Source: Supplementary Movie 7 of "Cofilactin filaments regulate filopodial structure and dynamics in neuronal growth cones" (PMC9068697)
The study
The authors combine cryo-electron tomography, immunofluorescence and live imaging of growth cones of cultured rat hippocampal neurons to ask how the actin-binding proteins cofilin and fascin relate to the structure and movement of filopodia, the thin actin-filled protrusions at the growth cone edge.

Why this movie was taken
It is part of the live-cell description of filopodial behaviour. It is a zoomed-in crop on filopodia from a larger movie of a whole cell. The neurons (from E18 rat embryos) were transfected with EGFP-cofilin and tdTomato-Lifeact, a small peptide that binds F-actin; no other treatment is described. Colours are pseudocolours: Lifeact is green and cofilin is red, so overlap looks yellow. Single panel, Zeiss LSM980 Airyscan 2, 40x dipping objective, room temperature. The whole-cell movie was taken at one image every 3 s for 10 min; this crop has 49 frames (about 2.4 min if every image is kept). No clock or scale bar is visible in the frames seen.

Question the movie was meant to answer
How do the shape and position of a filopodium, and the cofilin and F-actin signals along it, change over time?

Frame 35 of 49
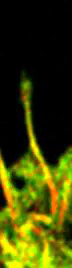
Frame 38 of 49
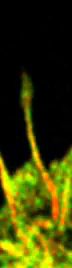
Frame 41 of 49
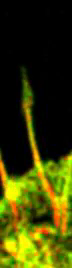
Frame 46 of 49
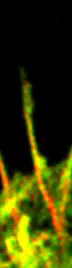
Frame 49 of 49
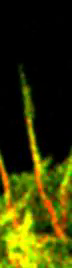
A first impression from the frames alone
After the break, nearly all lengthening occurs in a wide, dim distal zone while the bright shaft slides rearward at near-constant length. Seen by eye: between frames 35 and 49 the narrow bright shaft, from the base of the swelling to the broken end, keeps roughly the same length and moves toward the growth cone. The wider, dimmer zone between shaft and tip roughly doubles in length, changing from bulb to spindle to cylinder plus thread. The step in width and brightness at the base of the swelling persists and moves rearward. Inference: the compact bundle may have lost continuity with the tip complex as well as with the base, leaving a fascin-bundled rod free at both ends inside a membrane tube. The distal zone would then hold loose, frayed or newly assembled filaments. Normal treadmilling should instead extend a bundle of similar width. The notes treat this as tip assembly or membrane stretching and do not consider a bundle detached at both ends.

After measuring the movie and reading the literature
Broken filopodium: swelling made at tip drifts back
In the one broken nerve-cell filopodium seen, the shaft slides backward while a wide patch that formed at the tip drifts back with it and then narrows into an ordinary thin filopodium, which fits normal tip growth with rearward flow better than a loose rod, although tip growth itself was not tested.

When a filopodium breaks at its base, what happens to the part that is left? What could not be tested comes first: no marker shows actin being added at the tip or the bundle being continuous, and the speed of speckles in the narrow shaft could not be measured; in a neighbouring filopodium the same method found no flow. Everything below is one event in one filopodium.

The first reader saw the bright shaft slide toward the cell at constant length while only a wide, dim outer zone lengthened, and suggested a bundle freed at both ends. The geometry is largely right. From frame 36 to 49 the base of the wide zone and the broken end both move rearward about 14 pixels, so the shaft keeps its length. The distal zone grows from 34 to 56 pixels, 1.65-fold, mostly because its base moves back; the tip gains about 6 pixels. The zone is spread rather than depleted: summed across its width its signal is 5-30% above the adjoining shaft up to frame 43 and 5-20% below it at frames 45-49. Peak brightness falls as a ramp, not a step.

The origin and fate of the swelling weigh against the free rod. It forms at the very tip around frames 29-31 during fast retraction, and then drifts rearward with its texture. The whole-cell movie holds the same event and runs past the clip. There the swelling narrows from about 8 pixels to the shaft's 6 within roughly 30-36 seconds, leaving one thin, continuous-looking filopodium. One neighbouring filopodium shows a wide patch moving rearward without a break. Neither of the two other live clips shows a break or a swelling, so there is no independent repeat.

My reading, at about 80%, is that a small veil or loosened bundle end made at the tip is carried back by retrograde flow while new filopodium is added beyond it; two marks on one moving bundle then keep their spacing. The movement and narrowing are seen; tip assembly, continuity and cause are inferred. A brief fraying, or a small gap that healed, remains possible.

The paper uses this movie for the basal kink; its montage is cropped to the base, and the authors softened 'break' to 'kink' in review. The nearest paper opened, PMC3281045, already describes rearward transport of tip-assembled filopodia and veil with basal buckling and severing in growth cones. What remains new is one followed example, without a new mechanism.

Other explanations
1. Bundle detached from the tip complex as well as the base (first reader). For: wider zone, lower peak, constant shaft length, slightly lower summed signal at frames 45-49. Against: no gap or bright end seen; the width step is a travelling mark that began at the tip; the structure becomes one thin continuous-looking filopodium (1 of 1). About 8%; resolution cannot exclude a short-lived small gap that later healed.
2. Splayed or looped bundle end formed during retraction, later rezipped. This is one version of the best explanation (bundle itself rather than an added veil); light microscopy cannot separate the two. Perhaps a third of that 80%.
3. Membrane stretch or excess membrane with diffuse fluorophore. For: the bulb appears as the tip retracts. Against: signal per length similar to the actin bundle, with texture that moves rearward. No membrane marker. About 9%.
4. Focus or display effect. Against: the shaft stays sharp and the swelling travels coherently over 15-20 frames. About 3%.

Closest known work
Nearest: PMC3281045 (Forscher lab, 2012; opened, passages): in growth cones filopodia and veil are assembled at the leading edge and carried rearward, filopodial roots buckle in the transition zone, and myosin II helps sever and recycle the bundles. Same: basal buckling/severing with rearward transport of tip-assembled filopodia and veil. Differs: Aplysia, drug study. What is left as new: one followed example of a tip-born swelling that drifts rearward and narrows after a basal break; no new mechanism.
PMC11527427 (Myo10 counting, 2024; opened, passages): discusses frayed actin at tips and cites bulbous tips with splayed or looped actin (Li et al. 2023, not opened). Differs: U2OS, Myo10 overexpression, no basal break or rearward drift in the passages read.
PMC9068697 (source; opened, passages): basal kink only.
PMC4167701 and PMC8960877 (search openings only): lamellipodial cycles near filopodia; twisting and buckling of filopodial actin. Related, not the same.

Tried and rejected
Against or neutral to my reading: shaft texture speed not measurable (r 0.3 or less; best fits from -0.4 to 2.5 px/frame); neighbour texture speed about -0.1 to -0.3 px/frame, hardly better than zero shift, so it gives no flow control; distal texture after the event also unusable (r 0.13-0.14); red and green speeds in the swelling differ; summed signal in the swelling below the shaft's at frames 45-49. Method: coarse template matching gave wrong or ambiguous positions before the finer match; two zoom montages cut off the filopodium. No conversion to micrometres, as the movie file has no calibrated pixel size.

